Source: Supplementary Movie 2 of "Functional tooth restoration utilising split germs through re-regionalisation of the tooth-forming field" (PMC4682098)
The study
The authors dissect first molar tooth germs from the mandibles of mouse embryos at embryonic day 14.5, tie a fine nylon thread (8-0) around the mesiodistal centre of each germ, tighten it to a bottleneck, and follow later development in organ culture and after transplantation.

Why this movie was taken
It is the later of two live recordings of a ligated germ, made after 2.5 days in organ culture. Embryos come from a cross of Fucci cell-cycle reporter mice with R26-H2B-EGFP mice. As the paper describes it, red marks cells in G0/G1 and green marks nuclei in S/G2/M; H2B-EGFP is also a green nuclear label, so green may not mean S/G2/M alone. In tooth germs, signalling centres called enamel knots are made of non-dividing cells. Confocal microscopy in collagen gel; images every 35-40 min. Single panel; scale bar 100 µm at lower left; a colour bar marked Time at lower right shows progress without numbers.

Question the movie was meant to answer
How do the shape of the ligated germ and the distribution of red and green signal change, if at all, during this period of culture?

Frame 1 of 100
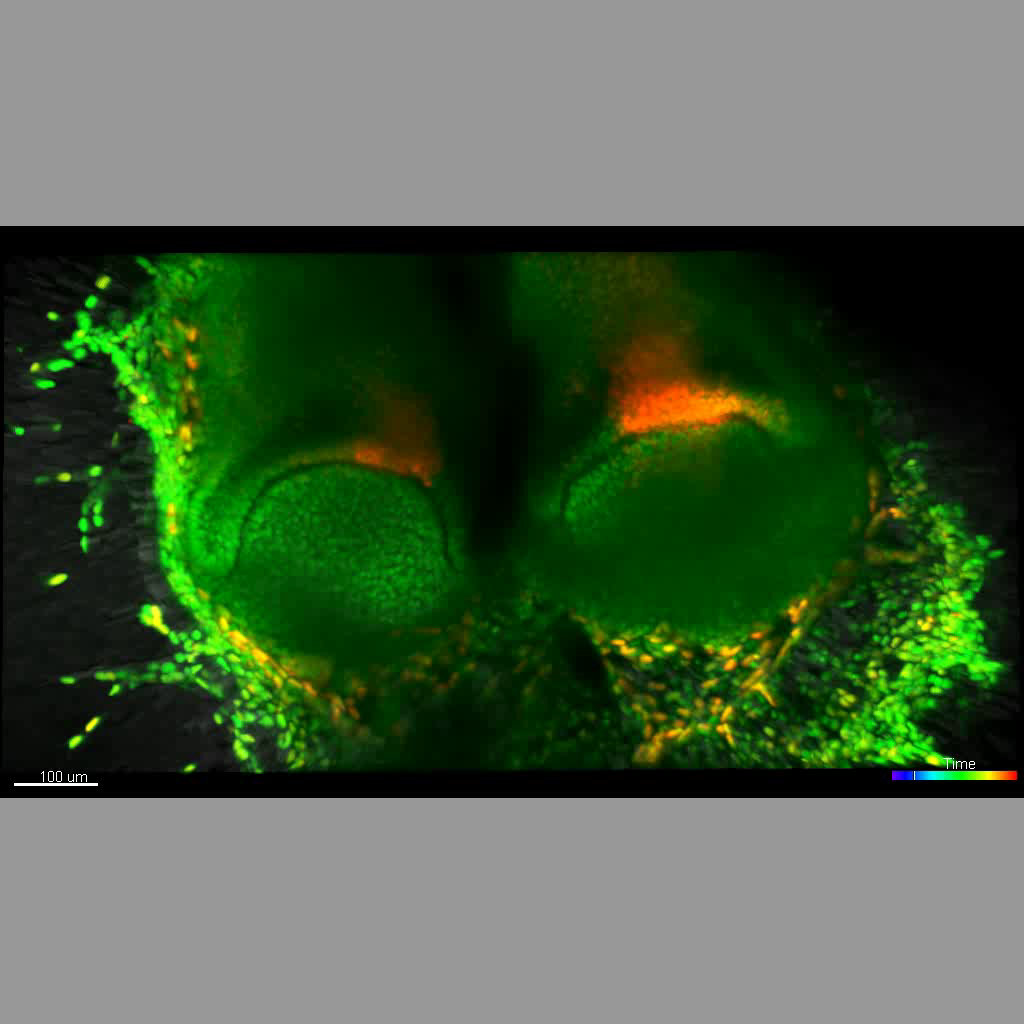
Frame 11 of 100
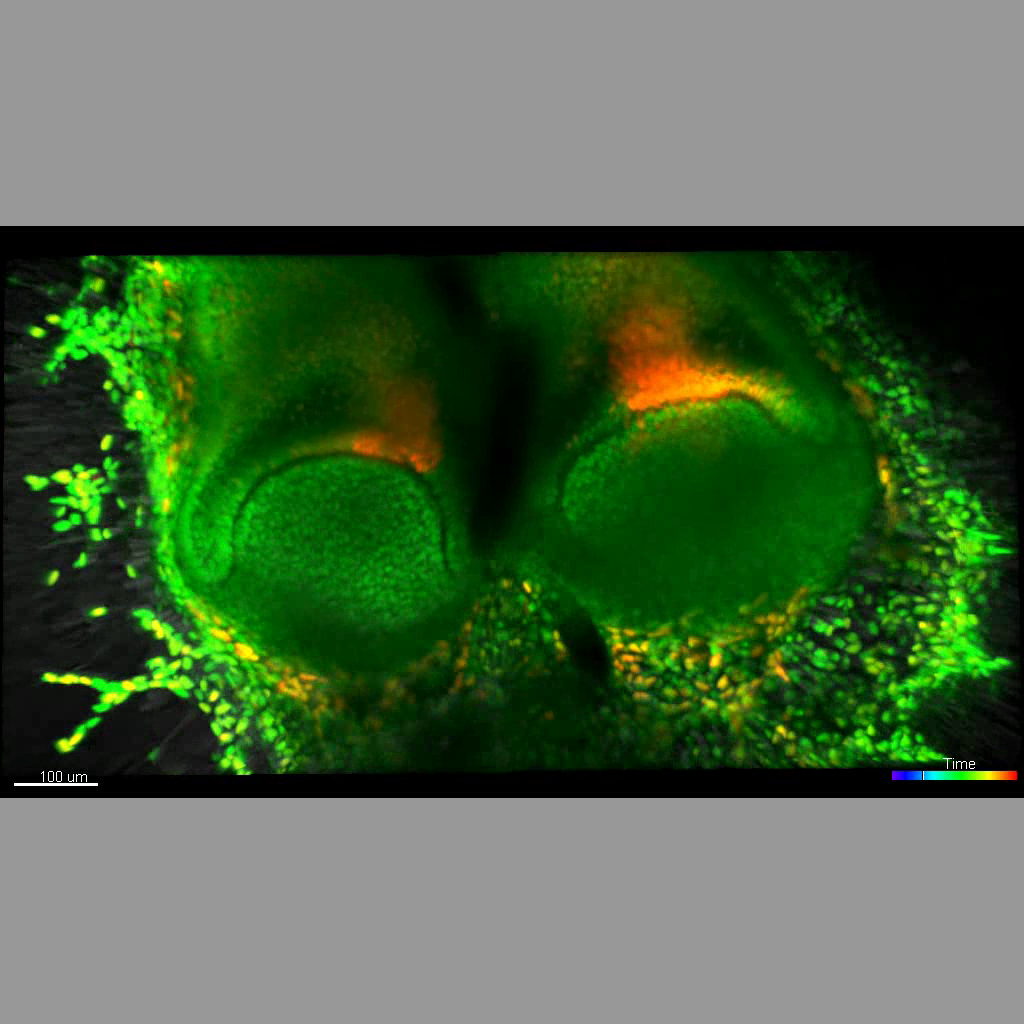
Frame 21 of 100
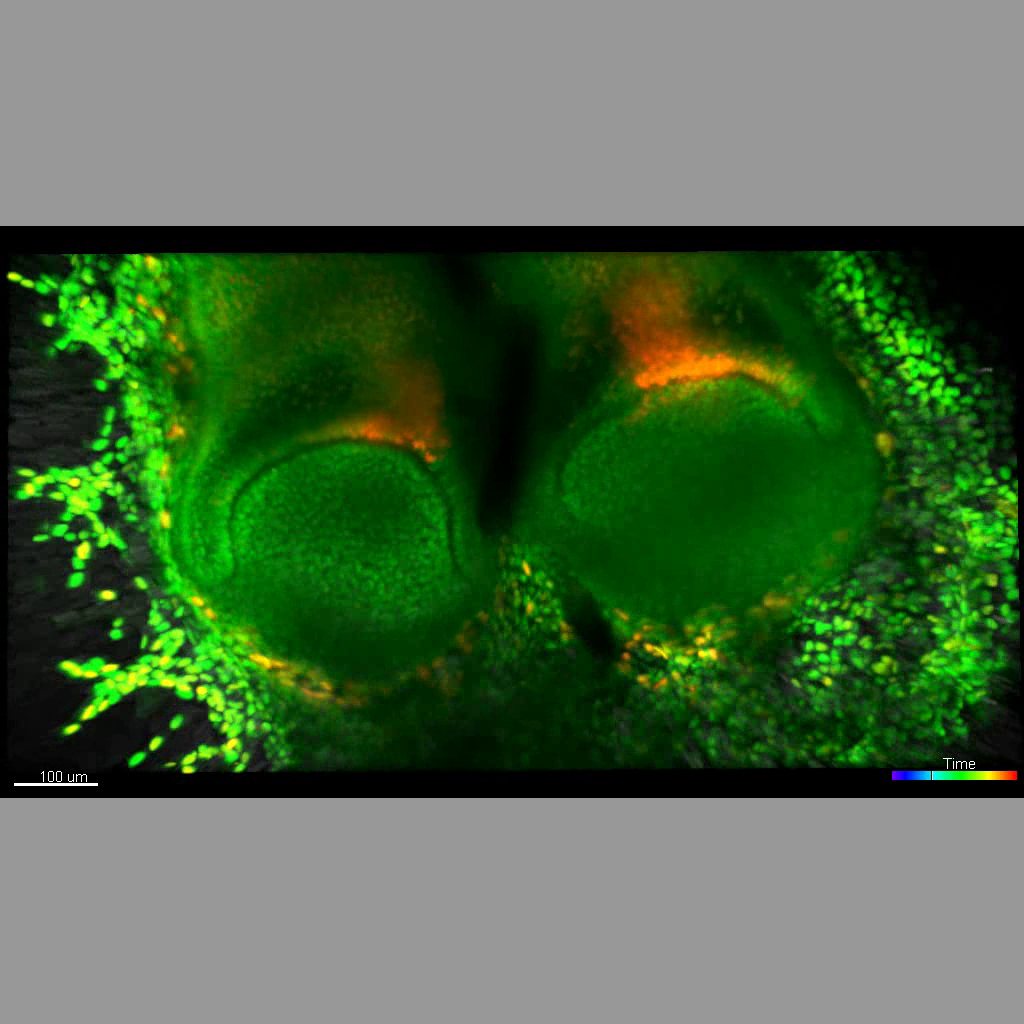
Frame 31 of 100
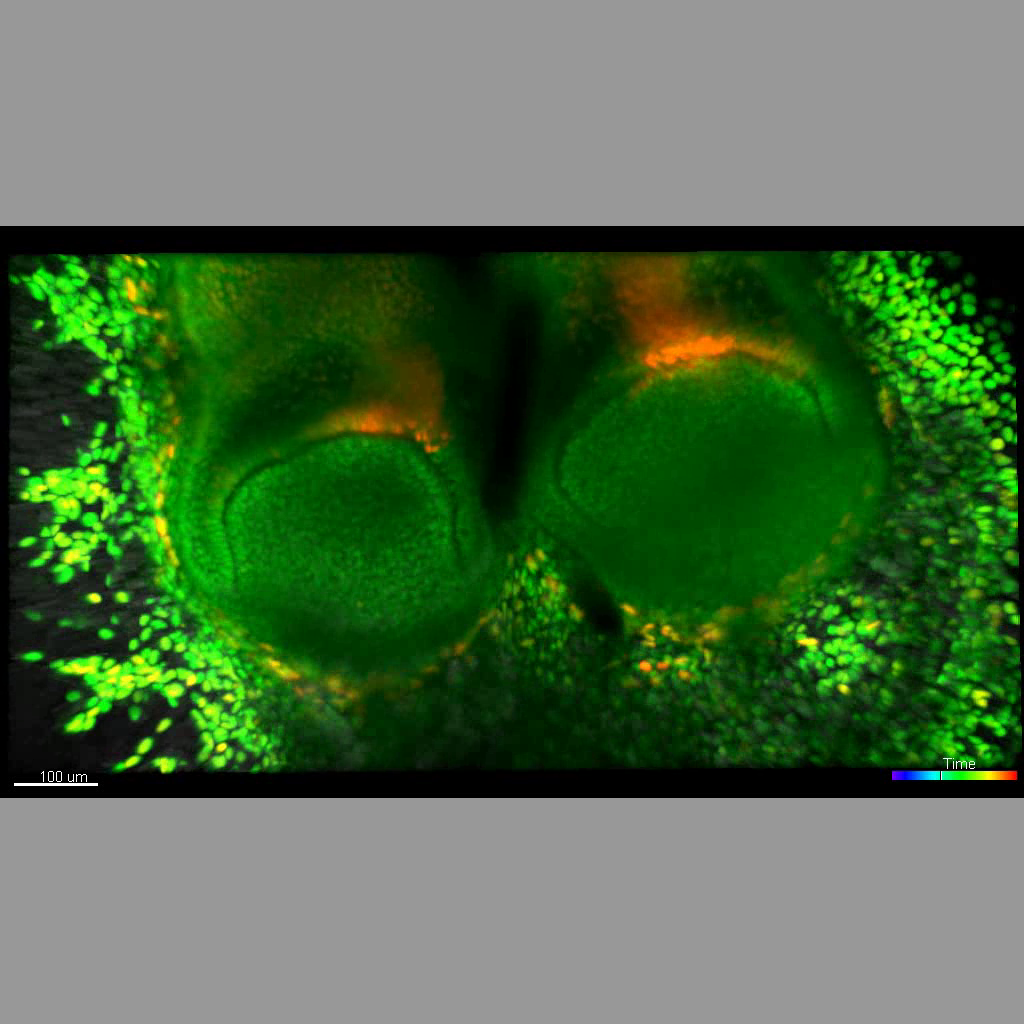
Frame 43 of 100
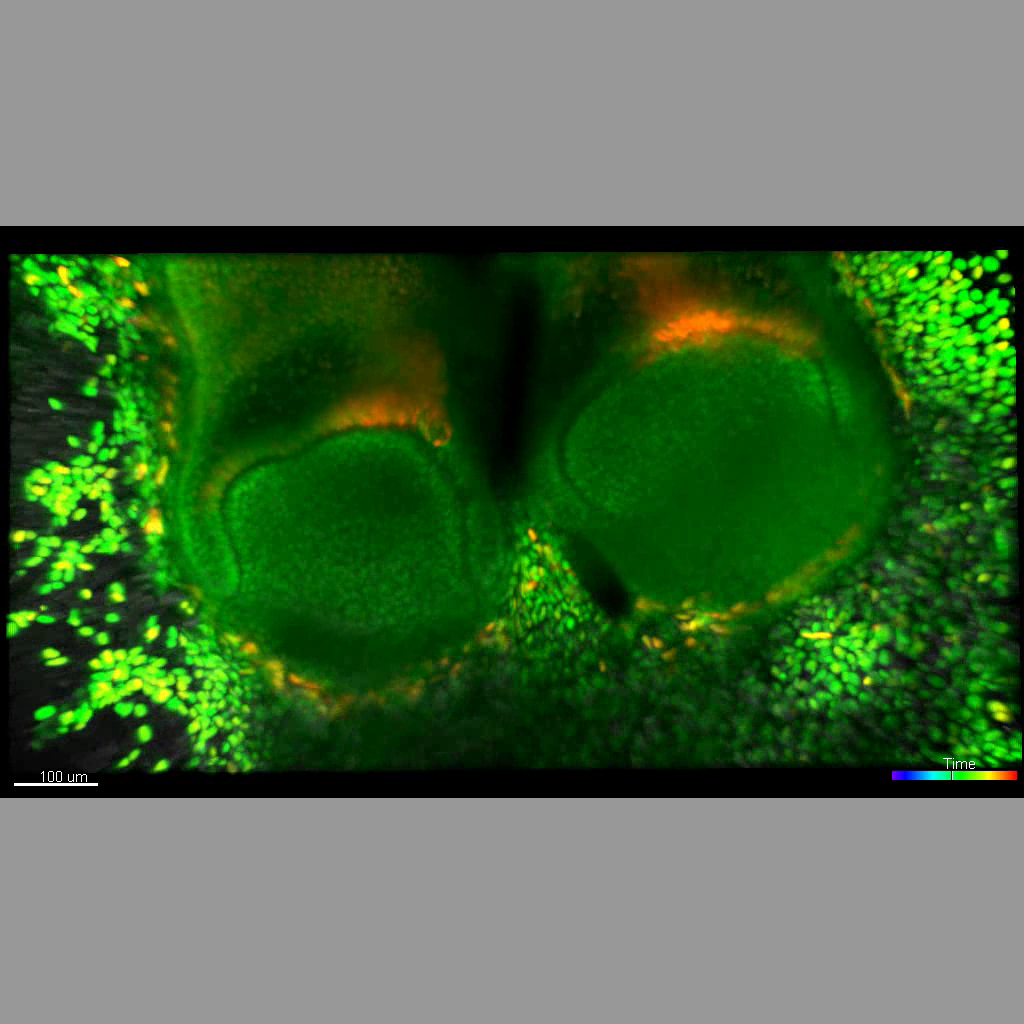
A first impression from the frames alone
Added G0/G1 sites lie on the side away from the thread in both halves, a mirror-like layout. Seen: the smaller half's first cluster sits toward the ligature and its second site appears on the outer shoulder. In the larger half the strongest signal begins on the ligature side of the crest, and later signal spreads over the outer shoulder and flank (83-100). The two halves therefore add quiescent epithelium in opposite directions. Inference: the constriction may reset polarity, or new sites may simply form where epithelium is free of inhibition and of the thread. A germ keeping its original mesiodistal polarity might be expected to add cusps the same way in both halves. The larger half's second site is uncertain because its cap leaves the field.

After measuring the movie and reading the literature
Second tooth signal appears away from thread
In one filmed mouse tooth germ tied in two, one half clearly adds a second spot of resting cells on the side away from the thread, but the other half cannot be shown to do so, so the mirror-image claim rests on one half of two.

The claim needs a new site of quiescent (red) epithelium on the outer side of both halves. It is shown in 1 of 2 halves of the one germ filmed. No second germ was filmed at this stage, and the ends of the germ are not identified, so polarity cannot be tested.

The left half is clear. A first red site lies moderately thread-ward on the crest, and a separate site appears on the outer shoulder after about frame 40. With the hand-drawn crest jittered 200 times, a separate outer peak occurs in 0 traces at frames 1 and 20, 168 at frame 60 and 200 at frame 100 (first trace). The paper marks this as a secondary enamel knot in Fig. 2b.

The right half fails the same test: 0-9 of 200 traces at frames 1-60. Its red is strongest at mid-crest, not on the ligature side, with an outer tail from the first frame. From frame 70 the crest leaves the field. A dim outer lobe in frames 77-100 may be a second knot or the flank of one broad site. The paper puts no secondary-knot arrow there.

Movie 1 does not help beyond showing first knots near the middle of each half. Fixed split germs have two Fgf4 spots in 4 of 4 halves, thread-near and outer, but any two spots along this axis fit that description. The outer spot is weaker in 3 of 4, stronger in the other. Sections show a lower outer cusp in 5 of 6 halves by eye, and mature teeth vary.

The likeliest cause in the left half is room. Its sites lie about 200 µm apart, with about 145-167 µm on the thread side and 235-274 µm outward, which fits the rule that knots form outside earlier knots' inhibition fields. This is inference. Against it, Fgf4 spots can be as close as about 120-144 µm, and the right half has nearly equal room both ways. Retained pattern is a serious rival: natural germs already have spots toward both ends, and cut molar fields make two teeth from distinct centres (PMC6382175). Thread shadow also hides some signal.

What remains is a site the authors already reported, with its time course. Mirror layout in this germ is undecided; an off-centre thread and marked ends would test it.

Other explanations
1) Each half keeps the cusp sites of its end of the molar, about 20%. For: natural day 3-4 germs have spots toward both ends; cut molar parts carry distinct centres, R2 and early M1. Against: Movie 1 shows a primary knot in each half. My earlier argument that split-half spots are closer together is withdrawn: gaps by eye are 144-309 µm split versus 120-376 µm natural. Needs marked ends.
2) The thread suppresses knots locally, about 12%. For: red in the right inner quarter stays at 6 or less (medians, f1-60) with green visible there. Against: the outer quarter is also low (5-16), and the left first site is thread-ward. Needs an off-centre thread.
3) Visibility: shadow hides thread-side sites, drift reveals the outer flank, about 13%. For: red cut near the thread; right crest off the field. Against: the left outer site is absent early (0/200) and present late (200/200) inside the field.
4) True polarity reset, about 3%. Untested.

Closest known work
Nearest for this event: PMC4682098 (source, opened) marks the left outer knot in Fig. 2b and pictures two sites per half in Fig. 2c. Left as new: only the time course of the left site and the failure to show a separate right one.
Nearest outside: PMC6382175 (opened, passages). Mouse molar fields of 14.3 dpc cut into anterior and posterior parts, 27 repeats: each formed its own signalling centre and a similarly sized tooth, the anterior centre a day earlier. Same: a divided field gives two teeth. Differs: complete cut, Shh-EGFP; direction of cusp addition not in the passages read.
PMC2912281 (opened, passages): new knots must escape inhibition fields of earlier ones. Same rule; human teeth, no splitting.
PMC12079774 (opened, passages): cusps follow secondary knots even under constraint; no split germs.
PMC6715786 (opened, passages): sequence of cusp formation within a tooth not fully characterised, so expecting one common direction is weak.
Searches for halved or mirror-image germs gave nothing closer in the open set.

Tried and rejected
'Right half begins on the ligature side': rejected, mid-crest. 'Polarity reset': untested. My first claim that the right half resists spacing because it has 215 µm of free thread-side crest: withdrawn, jittered medians are 172-205 µm, close to the outward length. My first claim that split-half spots are closer than natural ones: withdrawn. Right-half f70 peaks (189/200): field-edge artefact. Automatic germ outlines in Movie 1 failed on grey background; by-eye outlines put the first knots about 0.45 (left) and 0.51 (right) of the half from the thread at frame 30. The kymograph mixes in follicle signal and loses the right crest.

